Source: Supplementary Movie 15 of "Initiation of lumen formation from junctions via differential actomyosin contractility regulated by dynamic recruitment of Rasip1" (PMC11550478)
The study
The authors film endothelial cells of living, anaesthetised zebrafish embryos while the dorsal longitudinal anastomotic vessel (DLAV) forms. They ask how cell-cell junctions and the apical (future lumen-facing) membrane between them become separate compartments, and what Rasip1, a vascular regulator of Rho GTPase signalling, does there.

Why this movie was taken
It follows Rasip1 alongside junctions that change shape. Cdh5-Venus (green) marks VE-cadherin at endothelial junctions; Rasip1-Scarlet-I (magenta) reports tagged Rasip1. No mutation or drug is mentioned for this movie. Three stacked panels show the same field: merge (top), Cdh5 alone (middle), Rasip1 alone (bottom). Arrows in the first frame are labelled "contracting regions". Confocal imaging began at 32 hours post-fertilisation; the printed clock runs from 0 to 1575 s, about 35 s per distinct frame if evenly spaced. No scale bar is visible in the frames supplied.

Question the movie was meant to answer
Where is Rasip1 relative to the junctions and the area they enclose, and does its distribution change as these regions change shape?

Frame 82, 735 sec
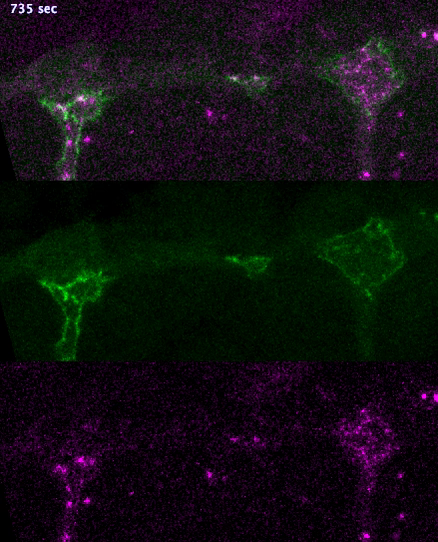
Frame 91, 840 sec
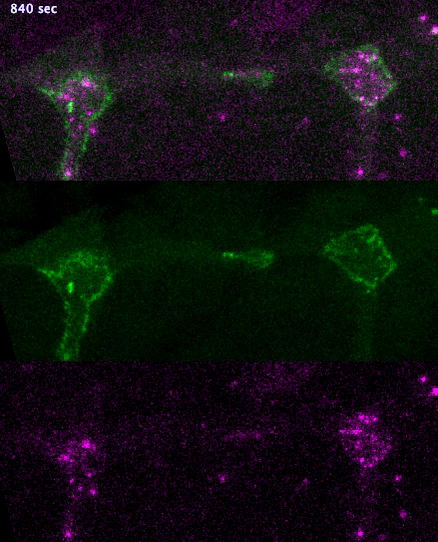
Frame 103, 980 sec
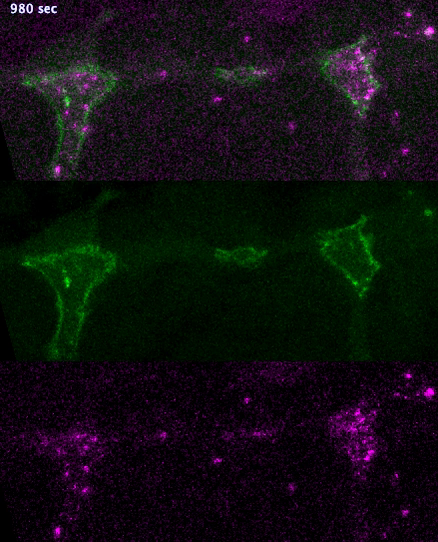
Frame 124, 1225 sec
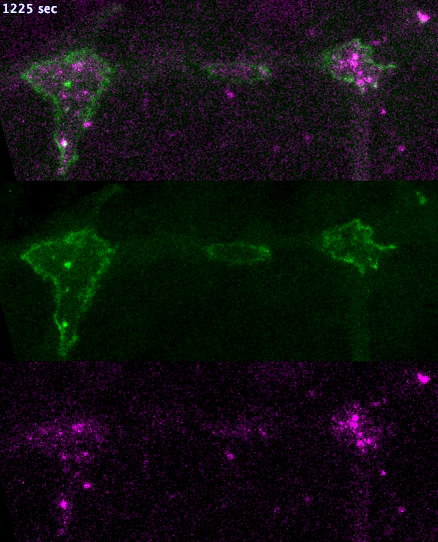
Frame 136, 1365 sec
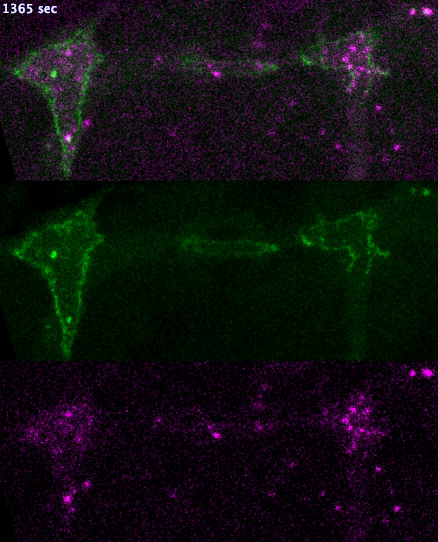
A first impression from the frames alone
Rasip1 density follows enclosed area inversely, as if a fixed pool is compacted and diluted. Seen: Rasip1 is finely speckled when the ring is large (about 700 s), densest and clumped when it is smallest (1225 s), and thinner as it reopens by 1575 s. The earlier notes estimate a nearly constant total. Inference: the apical pool exchanges slowly over minutes, so contraction would itself raise local Rasip1 and could give passive negative feedback on RhoA. That is a mechanical route to self-limiting pulses that needs no recruitment signal.

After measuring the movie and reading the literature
Rasip1 looks denser while a vessel patch shrinks
In one patch of future blood-vessel lining (one cycle, one embryo), the protein Rasip1 looked denser as the patch shrank and thinner as it reopened, but a junction marker changed in nearly the same way and the patch gained Rasip1 while growing minutes earlier, so a fixed pool being squeezed is not shown.

The tests that would settle this (FRAP, depth stacks, a membrane-only marker) cannot be run on the file. Those that could be run went mostly against the fixed-pool idea.

The ring on the right of Movie 15 is an apical compartment, the future lumen-facing membrane, bounded by VE-cadherin junctions. The first reader saw Rasip1 become dense as it shrank and thin out as it reopened, and proposed that a fixed pool was squeezed and diluted.

The visible event is real in one ring, for one cycle. The ring shrank from about 3,700 to 2,421 pixels by 1225 s and reopened to about 4,300. Mean Rasip1 moved the opposite way (log-log slope -1.07±0.09) and its total varied by 8%. Two other outlines agree on the main trend. Clumping did not follow area.

The flat total does not hold elsewhere. The same ring grew about 1.8-fold in the preceding 700 s, and its total Rasip1 rose about 1.6-fold. During the contraction the total fell with area (+0.29±0.08). The left ring, expanding at 735-1225 s, showed weak dilution (-0.33±0.08) and a rising total (+0.67±0.08). In Movie 16 domain and total shrank together, although part of the domain leaves the field. So compartments appear to gain or lose Rasip1 over minutes.

VE-cadherin inside the ring also rose and fell with area (slope -0.93; correlation with Rasip1 0.94). Folding, tilting or thickening under a flattened stack would do this to any marker, but that cause is inferred, and cadherin may itself be compacted. Against a purely geometric account, the Rasip1-to-cadherin ratio rose from 1.24-1.40 to 1.66 at the contraction, the relation survives removal of cadherin (partial rho -0.58), and cadherin tracks area only weakly frame to frame (rho -0.23). Some Rasip1-specific enrichment therefore remains, which fits the authors' recruitment view and their opto-RhoA experiments.

The paper already shows the event: Fig. 6E appears to be this ring, described as Rasip1 enrichment during constriction of the whole compartment. Fig. S5C plots total Rasip1 as a boundary-to-apical ratio, without area or time. I found no density-area relation in what I read. The nearest outside result is a fly study relating an apical protein's level to cell area around constriction peaks; advection as feedback on RhoA is established.

Nothing here measures RhoA feedback or exchange. What remains is a caution, from one ring, that part of the Fig. 6E enrichment may be geometry.

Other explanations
1. Fixed, slowly exchanging pool compacted and diluted (first reader), about 10%. For: density slope near -1 and flat total in 1 of 1 cycle at 630-1575 s. Against: total rises with area in the same ring at 0-700 s and in the left ring at 735-1225 s; total falls in the contraction; no repeat in Movie 16. A fixed pool over one short cycle is not excluded. Exchange rate is untested: Rasip1 pattern correlation is 0.44 at 35 s and 0.35 at 70 s against rotated nulls of 0.29 and 0.24, too noisy to decide, and not a measure of exchange.

2. Active recruitment of Rasip1 to contracting membrane as the main cause (authors), about 30%. For: Rasip1 clusters with Myl9a in Fig. 6I; opto-RhoA draws in Rasip1 (Figs 8F, S9); Rasip1 excess over Cdh5 here. Against: total does not rise while the ring contracts. Local redistribution at constant total would still fit.

3. Focus, bleaching or display artefact, about 10%. For: background drifts and z-range is unknown. Against: density rises then falls with shape and saturation is at most 0.5%.

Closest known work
Nearest, opened: PMC11550478 (source): same ring, same rise of Rasip1 on constriction; no density-area measurement, and recruitment is argued. Left as new: only the measurement that total Rasip1 stays within 8% over one cycle while interior Cdh5 changes alongside.

PMC7403717 (opened in passages): Drosophila mesoderm; apical βH-spectrin level and cell area are quantified around constriction and expansion peaks, and level rises with constriction. Same kind of measurement; different protein, tissue and conclusion.

PMC6546806 (review, opened in passages): contractility-driven advection as feedback on RhoA signalling; Rasip1 not in the passages read.

PMC9206115 (abstract only): Rho GAP RGA-3/4 chases Rho waves; delayed inhibitor feedback, not compaction.

PMC8380458 (abstract only): Rasip1 in zebrafish angiogenesis and anastomosis; no area-density relation in the abstract.

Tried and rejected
Tight Cdh5 segmentation failed in 7 time points and was replaced by hand outlines; the jump at 1400-1435 s is partly that switch, so results were repeated with other outlines.

Left ring: the first, loose outline included vessel haze and gave inconsistent slopes (0-700 s density -0.63±0.14; 630-1575 s +0.56±0.21), so it was redone tightly. The tight window clips the top of the ring from about 1225 s, so only 735-1225 s is used. This corrects my earlier statement that the left ring shows no inverse relation: it shows a weak one.

Middle ring: segmentation failed (areas shrink to 57 px while the ring visibly grows); its slopes are discarded.

No clear relation with area in the window: Rasip1 second-moment size relative to Cdh5 (rho 0.09) and clump index.

